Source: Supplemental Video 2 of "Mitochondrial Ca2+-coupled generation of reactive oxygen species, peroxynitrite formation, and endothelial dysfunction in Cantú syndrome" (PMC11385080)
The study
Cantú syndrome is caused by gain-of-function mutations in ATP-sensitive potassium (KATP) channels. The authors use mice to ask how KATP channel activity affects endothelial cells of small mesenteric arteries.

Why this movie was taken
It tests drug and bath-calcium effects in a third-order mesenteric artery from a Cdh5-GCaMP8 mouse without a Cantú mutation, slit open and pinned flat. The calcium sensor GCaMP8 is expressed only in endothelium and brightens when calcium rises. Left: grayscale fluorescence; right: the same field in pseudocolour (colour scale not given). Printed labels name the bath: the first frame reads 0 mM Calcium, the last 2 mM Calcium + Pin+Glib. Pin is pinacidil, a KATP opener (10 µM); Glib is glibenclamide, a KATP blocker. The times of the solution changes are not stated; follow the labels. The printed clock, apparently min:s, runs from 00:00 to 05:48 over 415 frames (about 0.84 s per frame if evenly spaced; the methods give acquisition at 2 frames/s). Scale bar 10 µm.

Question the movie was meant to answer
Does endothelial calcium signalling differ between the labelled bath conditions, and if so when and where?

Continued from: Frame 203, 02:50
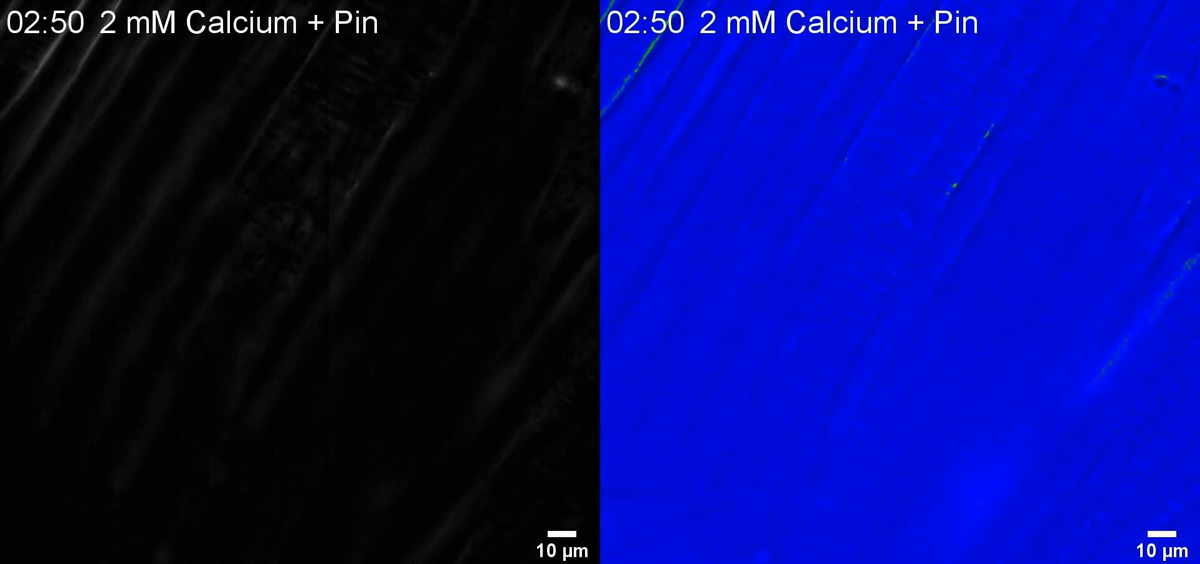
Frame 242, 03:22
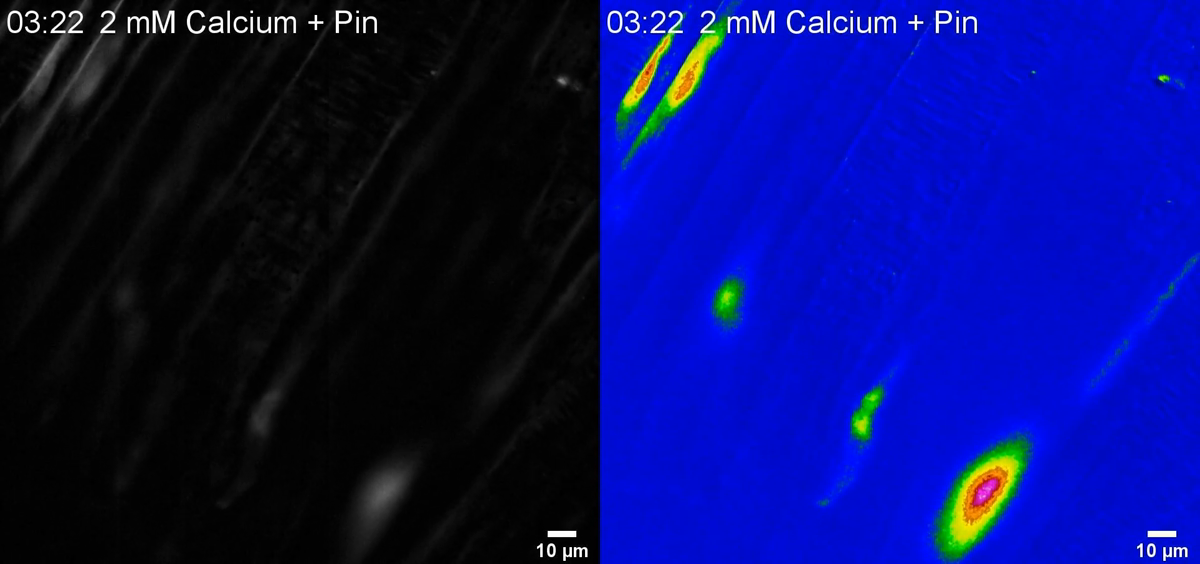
Individual endothelial cells now raise their calcium with 2 mM calcium and pinacidil present, the first strong signalling in the movie. The diffuse patch from 02:50 becomes a spindle roughly 40 µm long, climbing steeply until about 03:20. Two more sites appear by 03:01: a small one about 13 µm long, and a body with tapered ends that is strongest around 03:12 to 03:17, then eases slightly. Two adjoining cells at the opposite end of the field light up within about 3 s, between 03:18 and 03:21. Raw GCaMP8 brightens at these sites in broad, cell-like shapes, unlike the wall lines. The long band keeps rising too, to over twice its level at 02:31, while neighbouring streaks do not, so it is probably a modest calcium rise with some wall movement added.

The slow climbs suggest sustained entry, perhaps through store-operated or TRPV4 channels and strengthened by KATP hyperpolarization; the faster pair may add store release. Scattered cells start at different times, with no wave crossing the sheet, so their entry routes or stores probably differ. Without calcium restored alone, pinacidil's contribution remains unproven.

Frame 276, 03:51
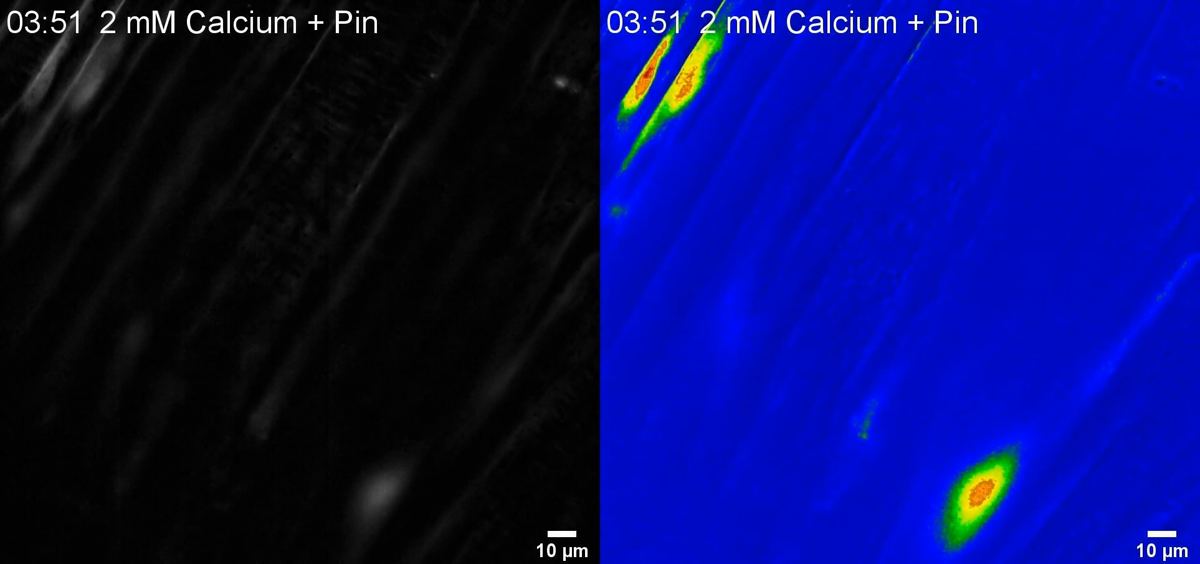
Endothelial cells now follow separate calcium courses, although bath calcium and pinacidil stay the same. Beside the small site active since about 03:01, a second cell, centred some 12 µm further along the same axis, fires. Its GCaMP8 jumps within 2 s at 03:25 to 03:26, fills a tapered body roughly 35 µm long, holds a plateau to about 03:30 and is gone by 03:33. So abrupt and brief a rise probably reflects IP3-receptor release, quickly cleared by pumps. The small site itself keeps a steady signal through 03:28, then fades over 15 to 20 s. The tapered cell drops to a trace between about 03:37 and 03:50, while the large spindle peaks near 03:32 and then declines without switching off. These slower falls suggest waning entry, perhaps as calcium inactivates its own channels, with pumps catching up.

The adjoining pair stays high throughout, so these declines are not a sheet-wide loss of drug action or signal. That plateau suggests sustained entry. A small weak site near the pair persists, but no wave recruits the silent cells. Slight wall movement, with lines returning and the debris signal fading after 03:37, may exaggerate the late falls.

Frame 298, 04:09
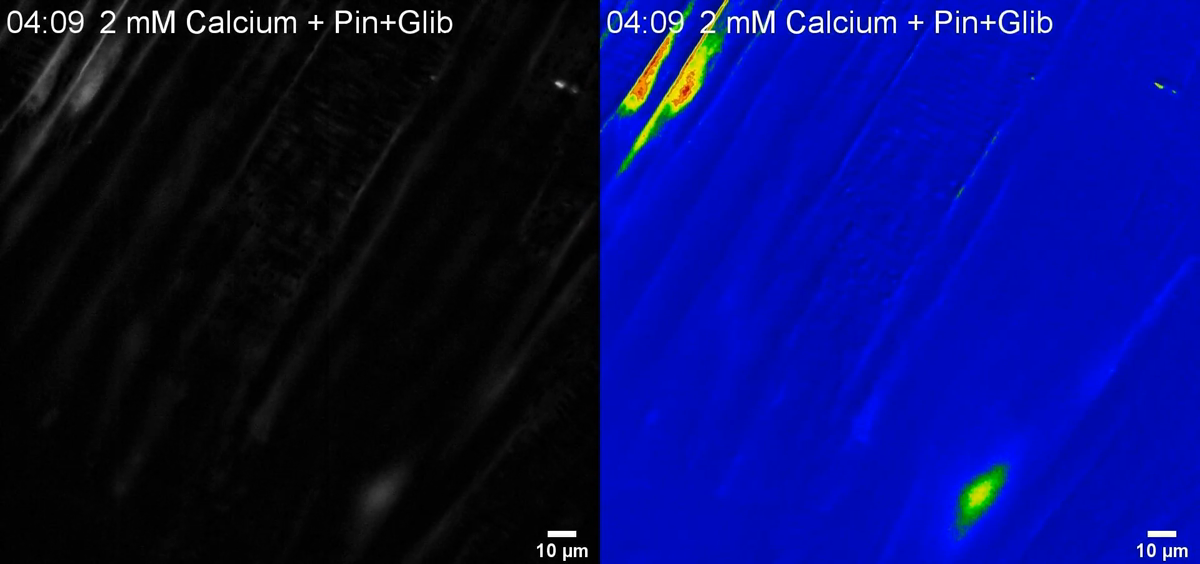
The cell that fired near 03:26 fires again, still in pinacidil and before glibenclamide appears on the label at 04:09. Its GCaMP8 more than doubles within 2 s at 03:52, fills the same tapered body as strongly as before, and is dark by 03:57. The two events peak about 24 s apart, so this cell has begun repeated firing, probably IP3-receptor release from stores that refill between events using the restored bath calcium.

Most other cells wind down. The large spindle falls steadily, losing its strongest core by 04:06, and the tapered cell's trace and the weak site near the pair leave the map by about 04:00. Pumps are probably outpacing fading entry there. The adjoining pair now splits: one member strengthens slightly, while the other begins to fall from about 04:02, losing roughly a fifth to a quarter of its raw signal by 04:09.

Neither that fall nor the spindle's can be credited to KATP block, since both began in pinacidil alone. The map has not reset, and at both earlier switches the reset came one frame after the label, so this frame still belongs to the pinacidil period in the map.

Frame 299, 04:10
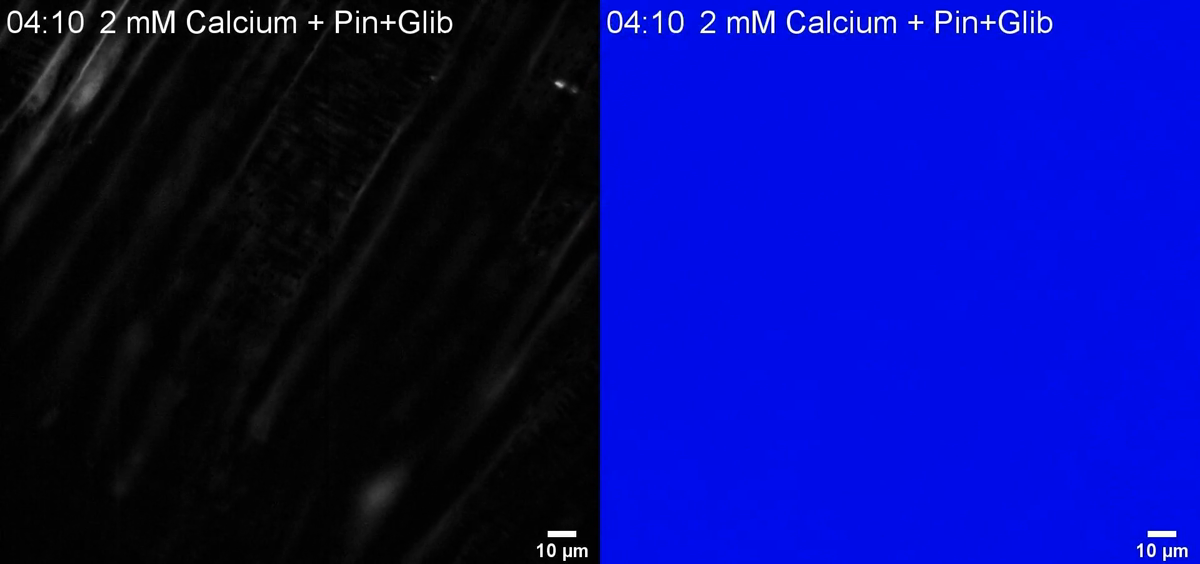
The same endothelial cells remain active as the glibenclamide period opens: in the raw GCaMP8 image the adjoining pair and the large spindle are about as bright as a second earlier, and no new cell lights up. If glibenclamide has reached the wall, closing KATP channels should depolarize the cells and weaken the pull on calcium, but no abrupt loss of signal is visible. The drug may not have acted yet, or calcium in these cells may not depend strongly on KATP hyperpolarization.

The map's blank field is a third reset, so it does not show calcium being switched off. Its new reference includes cells that are already active: an unchanged plateau will now look blank, and a calcium fall should appear as darkening. Raw activity and tissue position run smoothly through the reset, so nothing suggests a gap in the recording. The spindle and one member of the pair were already falling as this period began, so a continued fall in either will not by itself be a drug effect.

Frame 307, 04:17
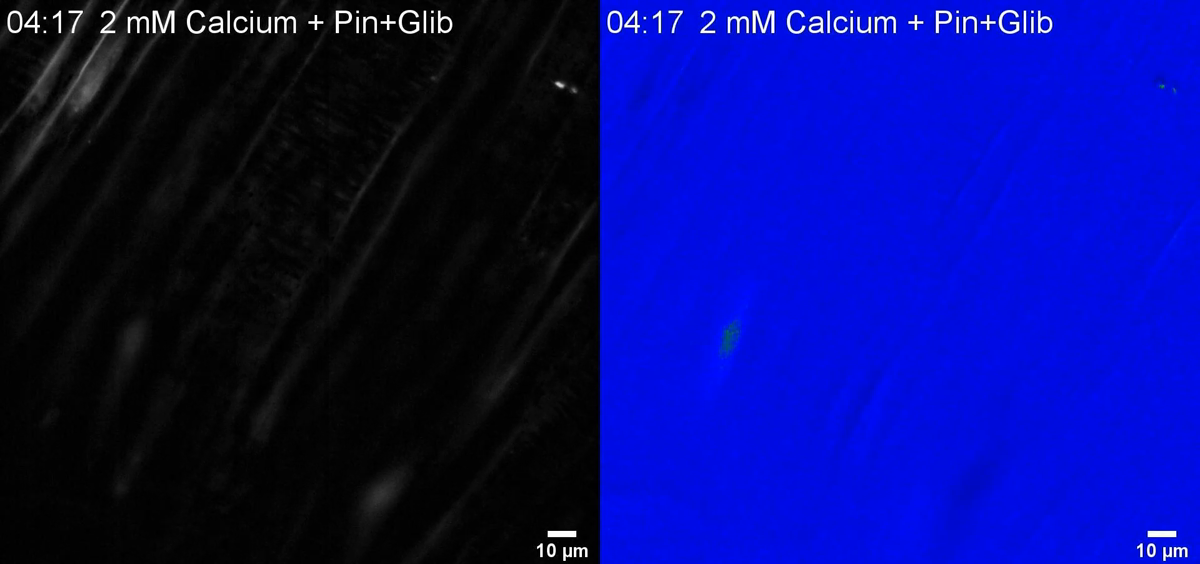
The repeatedly firing endothelial cell fires a third time with glibenclamide on the label, so KATP block, if the drug has reached the wall, does not silence it. GCaMP8 there is near its trace level at 04:13, fills the same tapered area roughly 35 µm long by 04:14, peaks at 04:15 and falls back to a small core by 04:17. This peak comes about 23 s after the one in pinacidil alone, much the same as the previous interval of 24 s, and is of similar size. Such a quick rise and fall probably reflects IP3-receptor release from stores refilled since bath calcium returned, cleared by pumps. Release of this kind needs little help from membrane voltage, though brief channel entry could contribute. It stays within this one cell and recruits no neighbour.

The large spindle darkens below its new reference, so its calcium is probably still falling. One member of the adjoining pair also keeps losing raw GCaMP8 while the other holds. Both declines began in pinacidil alone, so glibenclamide need not be the cause.

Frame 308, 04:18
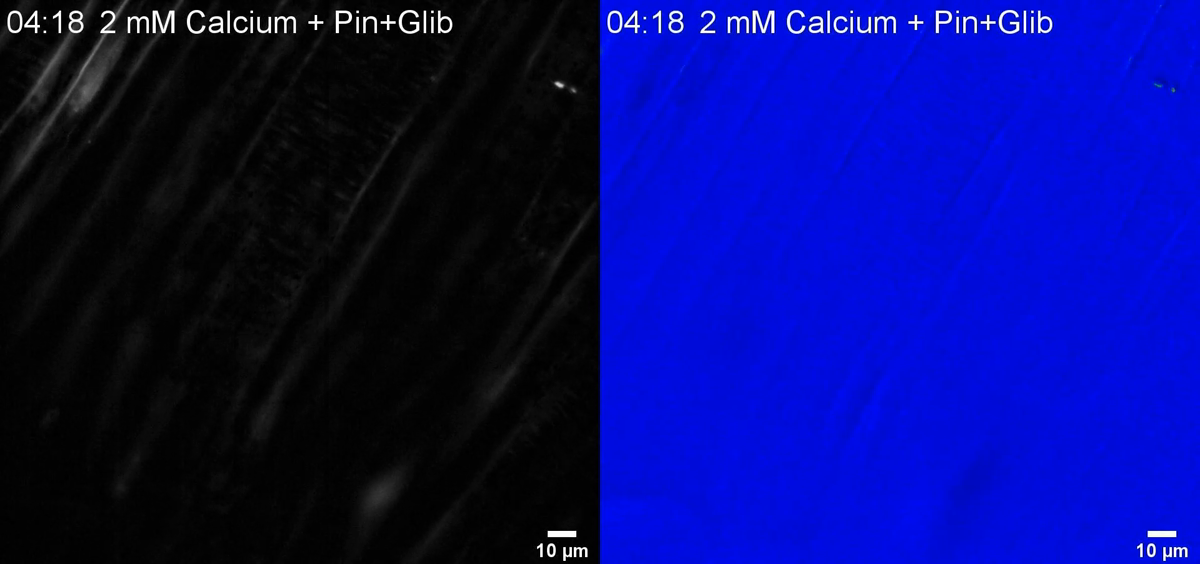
The endothelial cell that fired now ends its transient: calcium returns to about its level at the start of the glibenclamide period. Its remaining core of GCaMP8 signal disappears from the map between 04:17 and 04:18, and the raw signal dims there too, leaving only a faint trace. The whole event therefore lasted about 4 to 5 labelled seconds. Fine wall lines strengthen across the sheet at the same moment, so the wall has shifted slightly, but the neighbouring streaks do not dim. The fall is thus local and not a loss of focus.

Such quick clearance suggests that release or entry stopped and that pumps into the endoplasmic reticulum and across the plasma membrane still work well. No neighbour fires in its wake.

The adjoining pair keeps its raw signal and the large spindle stays below its reference, so glibenclamide's effect on sustained activity is still undecided.

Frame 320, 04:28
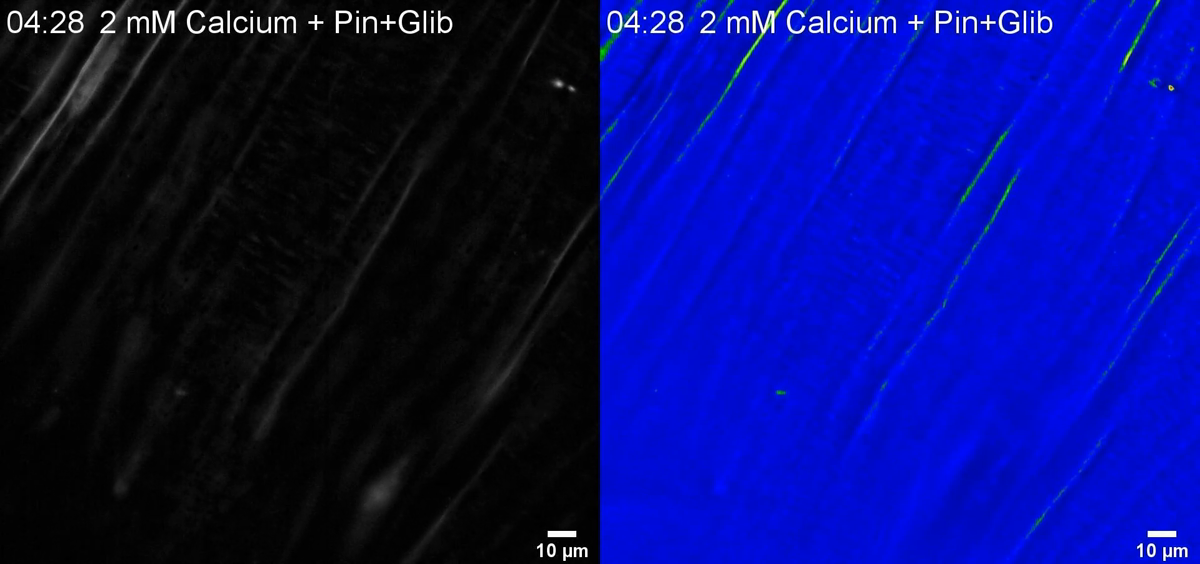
One member of the adjoining pair loses most of its calcium rise in the first 20 labelled seconds of glibenclamide. Its raw GCaMP8 is now little more than half its level at 04:00, and it no longer stands out as a filled cell body. The other member keeps most of its signal but has started to ease since about 04:17. A weaker pull on calcium after KATP block could contribute, but the first cell was already falling before the drug label, and the wall is moving.

At the field edge beyond the pair, a broad patch brightens from 04:23, peaks around 04:24, shrinks by 04:26 and settles to a lower level by 04:28. This is probably a brief calcium transient in a cell only partly in view. It is wider than the wall lines and shrinks while they strengthen, which argues against movement alone, but the label covers much of that corner in the raw image.

Wall lines strengthen together across the sheet from 04:20, and the raw streaks sharpen, so the tissue is shifting sideways and into focus. Renewed muscle tone after KATP block could contribute, but similar movement occurred before any drug. A spot a few µm across that appears from about 04:21 probably also came into focus. The spindle's sharper core reflects focus as well as calcium.

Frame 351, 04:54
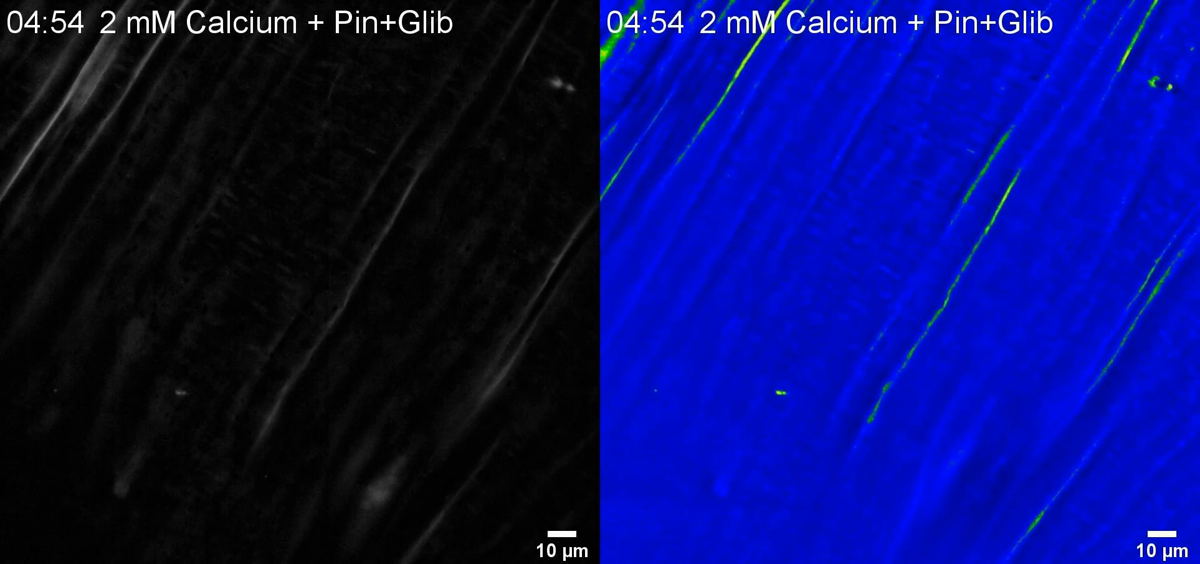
The repeatedly firing endothelial cell fires twice more under glibenclamide. After a small foothill from 04:33 it peaks at 04:38 and is dark by 04:41; it then fires more strongly at 04:49, over the same tapered body roughly 35 µm long, and is dark again by 04:54. The first peak comes about 23 s after the last, as in the earlier intervals, and the second only about 11 s later. Wall lines hold nearly steady meanwhile, so movement cannot explain flashes confined to one cell body, and no neighbour follows.

Repeated firing from a low baseline suggests stores that release through IP3 receptors, then refill by ER pumps, probably supported by entry from the restored bath calcium. The partly hidden cell at the field edge also brightens broadly near 04:40 and again near 04:52, which strengthens the earlier reading of calcium signalling there.

The spindle holds a reduced plateau. The pair does not hold: its weaker member settles at about half its earlier raw signal, and the other eases gradually. KATP block has therefore not abolished brief or sustained activity by about 45 labelled seconds, though the movie cannot confirm block, and the repeated firing began before glibenclamide.

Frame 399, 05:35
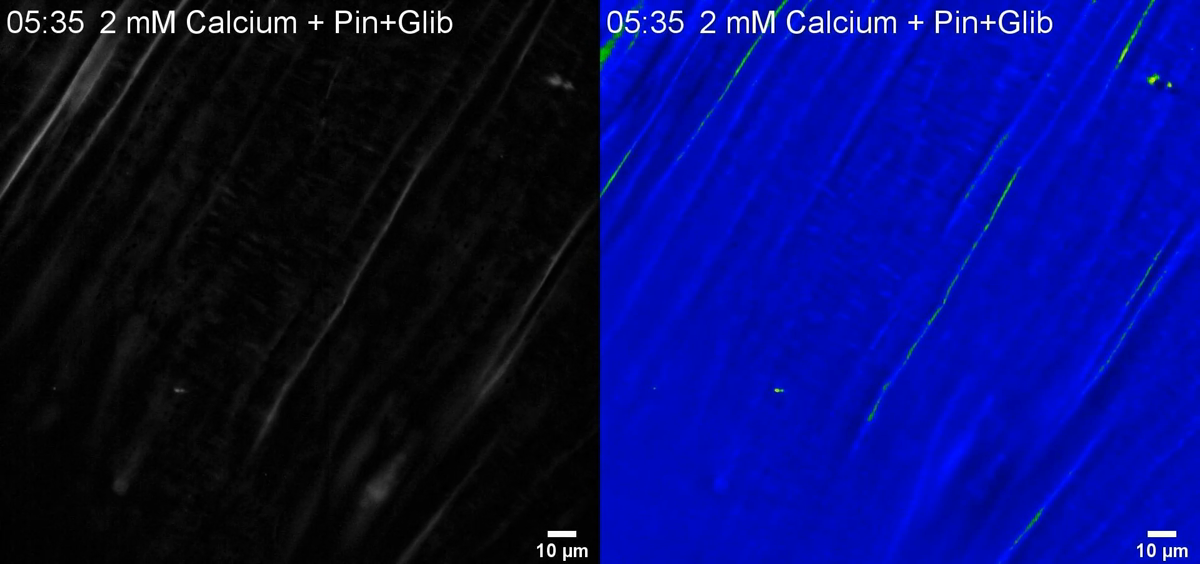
The firing endothelial cell now has a longer, slower-building calcium event under glibenclamide. It shows small, low rises from about 05:02 to 05:10, climbs to a first hump at 05:15 to 05:16 and to its main peak at 05:19, when GCaMP8 strongly fills about 15 µm of its broad middle and faintly traces tapered ends. By 05:22 it is dark again. Most earlier flashes lasted about 4 to 5 s, so this is either one sustained rise or several releases close together. Repeated IP3-receptor release topped up by calcium entry could produce such a build-up, and pumps then clear it within about 3 s. Wall lines barely change as the cell darkens, so movement cannot account for it.

The partly hidden cell at the field edge peaks near 05:15, close to this cell's first hump, but its other rises do not match, so the coincidence need not mean communication. The spindle holds its reduced plateau. The pair's weaker member stays low and the stronger one has eased only slightly further, so some sustained activity has lasted nearly 90 labelled seconds with glibenclamide, although the movie cannot confirm KATP block.

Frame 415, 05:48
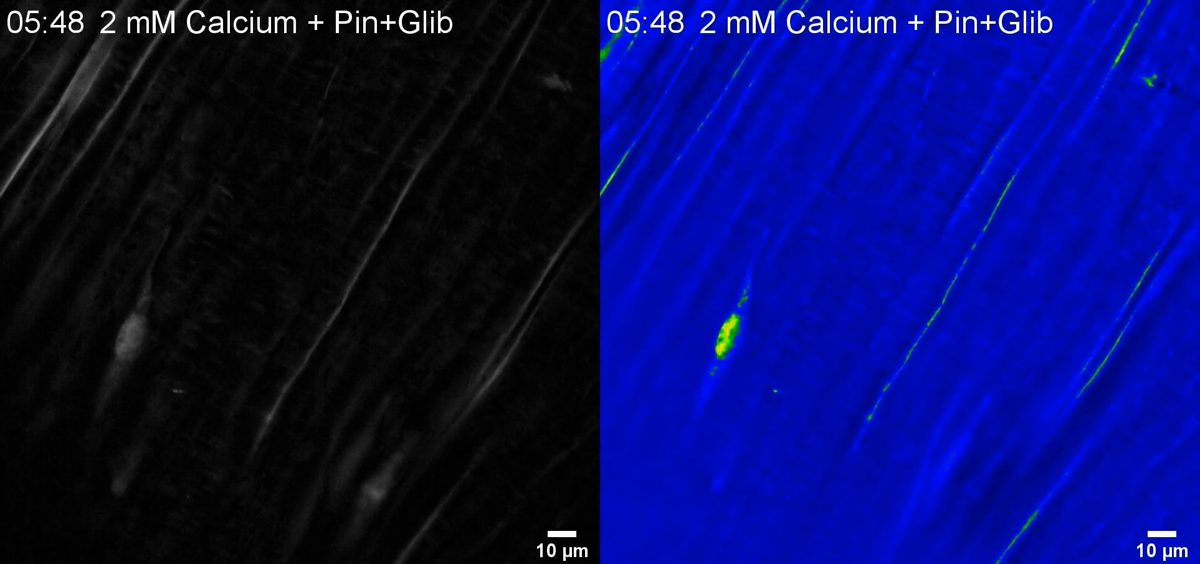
The same endothelial cell fires again as the movie ends under glibenclamide. It is silent through 05:45, then by 05:47 GCaMP8 brightly fills an oval middle about 15 µm long, with fainter signal in both tapered ends. This rise within about 2 s is much faster than its previous build-up and suggests IP3-receptor release from refilled stores; the oval is probably the thick region around the nucleus, where more sensor is present. Wall lines barely change, and no neighbour joins in. The edge cell fluctuates on its own schedule, with peaks near 05:37 and 05:44. The stronger member of the pair has fallen to about half its level at 04:10, while the spindle stays on its plateau.

Across the movie, strong signalling is absent without bath calcium, with or without pinacidil; one site brightens very faintly late in that period. Scattered cells become active after calcium returns. Under glibenclamide the sustained signals mostly shrink, but one cell keeps firing as it had in pinacidil. Bath calcium therefore appears to matter most, through entry or store refilling. KATP's share stays unresolved: there is no calcium-alone period, drug order is fixed, few cells are active, and several declines began before the blocker.

